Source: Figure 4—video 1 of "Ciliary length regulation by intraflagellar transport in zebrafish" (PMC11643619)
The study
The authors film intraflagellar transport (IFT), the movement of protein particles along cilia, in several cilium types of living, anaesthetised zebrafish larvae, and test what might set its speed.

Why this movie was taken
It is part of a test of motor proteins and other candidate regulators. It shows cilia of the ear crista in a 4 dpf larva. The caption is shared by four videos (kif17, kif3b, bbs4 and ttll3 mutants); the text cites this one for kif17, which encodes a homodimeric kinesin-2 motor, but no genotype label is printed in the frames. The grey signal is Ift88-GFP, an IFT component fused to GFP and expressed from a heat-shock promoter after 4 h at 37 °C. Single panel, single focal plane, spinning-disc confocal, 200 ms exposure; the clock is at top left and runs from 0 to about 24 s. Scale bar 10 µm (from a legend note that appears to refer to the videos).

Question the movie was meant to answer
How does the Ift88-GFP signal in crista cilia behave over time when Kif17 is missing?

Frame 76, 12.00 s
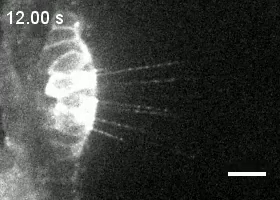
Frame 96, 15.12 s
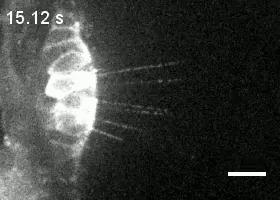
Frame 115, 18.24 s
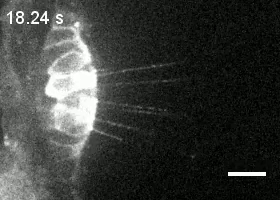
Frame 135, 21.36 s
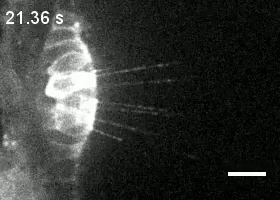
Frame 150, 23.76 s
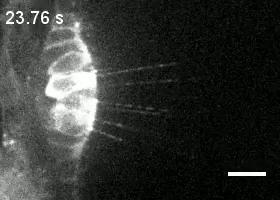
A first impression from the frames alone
Two successive outward IFT trains lose motion at the same place on one kinocilium, short of the visible end. Seen: the bright leader leaves a nearly still remnant near 19.4 µm from about 11 s, and the follower, which had run at about 0.4 µm/s, halts near 19.2 µm at about 20 s and stays there. Faint Ift88-GFP lies farther out, so this is not the end of the labelled cilium. Two stalls within about 0.2 µm suggest a fixed feature of the axoneme rather than random motor loss. Established: in C. elegans, the Kif17 relative OSM-3 carries trains along the distal singlet segment, while heterotrimeric kinesin-2 works on the doublet region. Inference: if this is the kif17 mutant, the site could be a zone where heterotrimeric kinesin-2 alone hands over poorly. A local microtubule defect, a remnant acting as a roadblock, or a tilt of the cilium out of focus are alternatives. It is one cilium and two trains.

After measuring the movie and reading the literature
Outbound cargo trains stall in kif17-mutant ear cilia
In one film of a kif17-mutant zebrafish ear, two outbound protein trains did stop at the same spot on one cilium, but outbound trains also stopped on the other four cilia measured, at other distances, so one special place is not needed to explain it.

Intraflagellar transport trains carry material outwards on kinesin and inwards on dynein. The first reader saw two outward trains on one kinocilium lose motion at one place and proposed a fixed axonemal feature, perhaps where heterotrimeric kinesin-2 alone hands over poorly.

What is untested comes first. There is one kif17 movie, no sibling matched for GFP brightness, and no test of stops against crossings by inward trains. No cause is shown.

The event is real (one cilium, two trains). After removal of repeated frames and drift correction, the leader runs at about 0.3 µm/s, slows at 16.9 µm and splits at about 11 s. Its front part moves on to 19.7 µm; a remnant sits at 17.0 µm for about 3 s, then creeps or fades, and is gone from the site by 16-17 s. A second train halts at 17.0 µm at about 20 s and is seen there for the last 4 s. The stops agree within 0.15 µm. Signal continues beyond, and the cilium does not widen there, so neither tip nor focus explains it.

A special place is not needed. Outward trains also stall on the other four measured cilia, at sites including 14.9 µm on cilium 1, 9.5 and 12-14.5 µm on cilium 3, and 13.6 µm on cilium 4. The stalled share of outward patches rises from 17/113 to 27/85 across the film, and from 16/95 to 21/67 without cilium 2; wild type, kif3b and the ift88 morphant stay at about 0.1 or less. But the rise is carried mainly by cilia 2 and 3: without both it is 14/70 to 11/45, and cilium 5 goes the other way. The bbs4 and ttll3 movies also stall more than wild type. Inward trains keep about 1.4-1.5 µm/s on three cilia but are slower late on cilia 1 and 3, from few patches. A match within 0.2 µm is roughly a 5% event on this cilium, chosen after the fact; a local defect remains possible.

The genotype is settled by Figure 4A: the kif17 snapshot is this crista and its kymograph matches cilium 1. The paper reports speeds similar to controls and does not discuss stopping, although its printed kymograph shows it.

Inference: stalling is common in this specimen, and the same-site pair is more likely chance or queueing. Lack of Kif17 could contribute, but this movie also has the brightest cell bodies of the five measured, so overexpression or light stress are equally open. Stalling, splitting and fusing trains are already described in mouse olfactory cilia, where Kif17 is dispensable. What remains new is only this example. The decisive test is stall frequency and position over time in many kif17 mutants and siblings matched for GFP brightness and light dose.

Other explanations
1) Fixed local defect or obstacle on cilium 2 (about 25%). For: two stops within 0.15 µm. Against: part of the leader passed; the cilium has a second faint stall site at 9.9 µm; chosen post hoc. A rough estimate gives 5% that a random stall lands within 0.2 µm of an existing c2 site and 2.5-10% on other cilia. That 5% neither proves nor excludes a fixed site.
2) Remnant acting as roadblock (about 10%). Against: signal at the site is at or below noise at 16-17 s, before the follower arrives. A dim or unlabelled residue is not excluded.
3) Handover or doublet-to-singlet zone failing without Kif17 (about 5%). For: genotype is established, since the kif17 panel of Fig 4A shows this crista. Against: stall sites spread from 9.5 to 17 µm between cilia (assuming similar build); mouse olfactory cilia show no such zoning (PMC4284812). No axoneme structure was measured.
4) Tilt or focus (under 5%). Fitted width at 16-18 µm is 1.12-1.15 px, like 1.07-1.12 px at 12-14 µm; it broadens beyond 20 µm, so the outer cilium does leave focus, but not at the site.
5) Bleaching, drift, repeated frames: rejected.
6) Collision with inward trains, as in Chlamydomonas VashL (about 10%): not tested.
As upstream cause of stalling, overexpression, heat-shock or light stress stays open: 29% of the cell-body region exceeds grey 200 here, 0-1% in four other movies, so it is confounded with genotype.

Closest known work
Nearest: PMC4284812 (opened by passages), mouse olfactory cilia. Same: IFT stalling/restarting, mid-cilium reversals, fusions and fissions, and Kif17 dispensable for distal IFT. Differs: species, dominant-negative Kif17, and no repeated stop site in the passages read. Left as new: only this example, a raised stall share in one kif17 zebrafish crista, with one same-site pair.
PMC11770126 (opened), Chlamydomonas VashL mutant: stop-and-go trains, every stop tied to crossing by an opposite train; crossings were not tested here.
PMC3679542 (opened), Chlamydomonas: rare pauses, with paused trains accumulating through surface adhesion; here the cilia are not seen to adhere to a surface.
PMC11148470 (abstract only), Leishmania: IFT speed responds to genetic and mechanical changes in beating.
PMC3555962 (abstract only): C. elegans, only OSM-3 enters the distal segment; basis of the first reader's idea.

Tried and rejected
Drift and repeated frames; tilt at the site by width; follower bleaching; a visible remnant as roadblock. A field-wide progressive failure, my earlier wording, was narrowed: without c2 and c3 the rise is nearly flat. The whole-kymograph velocity peak is pulled by static tips, so local patches with static positions excluded were used; it does fall late on c1-c4 and not c5. The automatic remnant tracker jumped to the leader and was discarded for peak lists. Positive control: the patch method finds steady running in wild type and kif3b. ttll3 cilia carry static stripes that inflate their stall fraction. Static ridges were not excluded for the ift88 morphant. Windows overlap, so no p value is claimed. Cilia 3 and 4 are close neighbours, so cross-talk is possible.

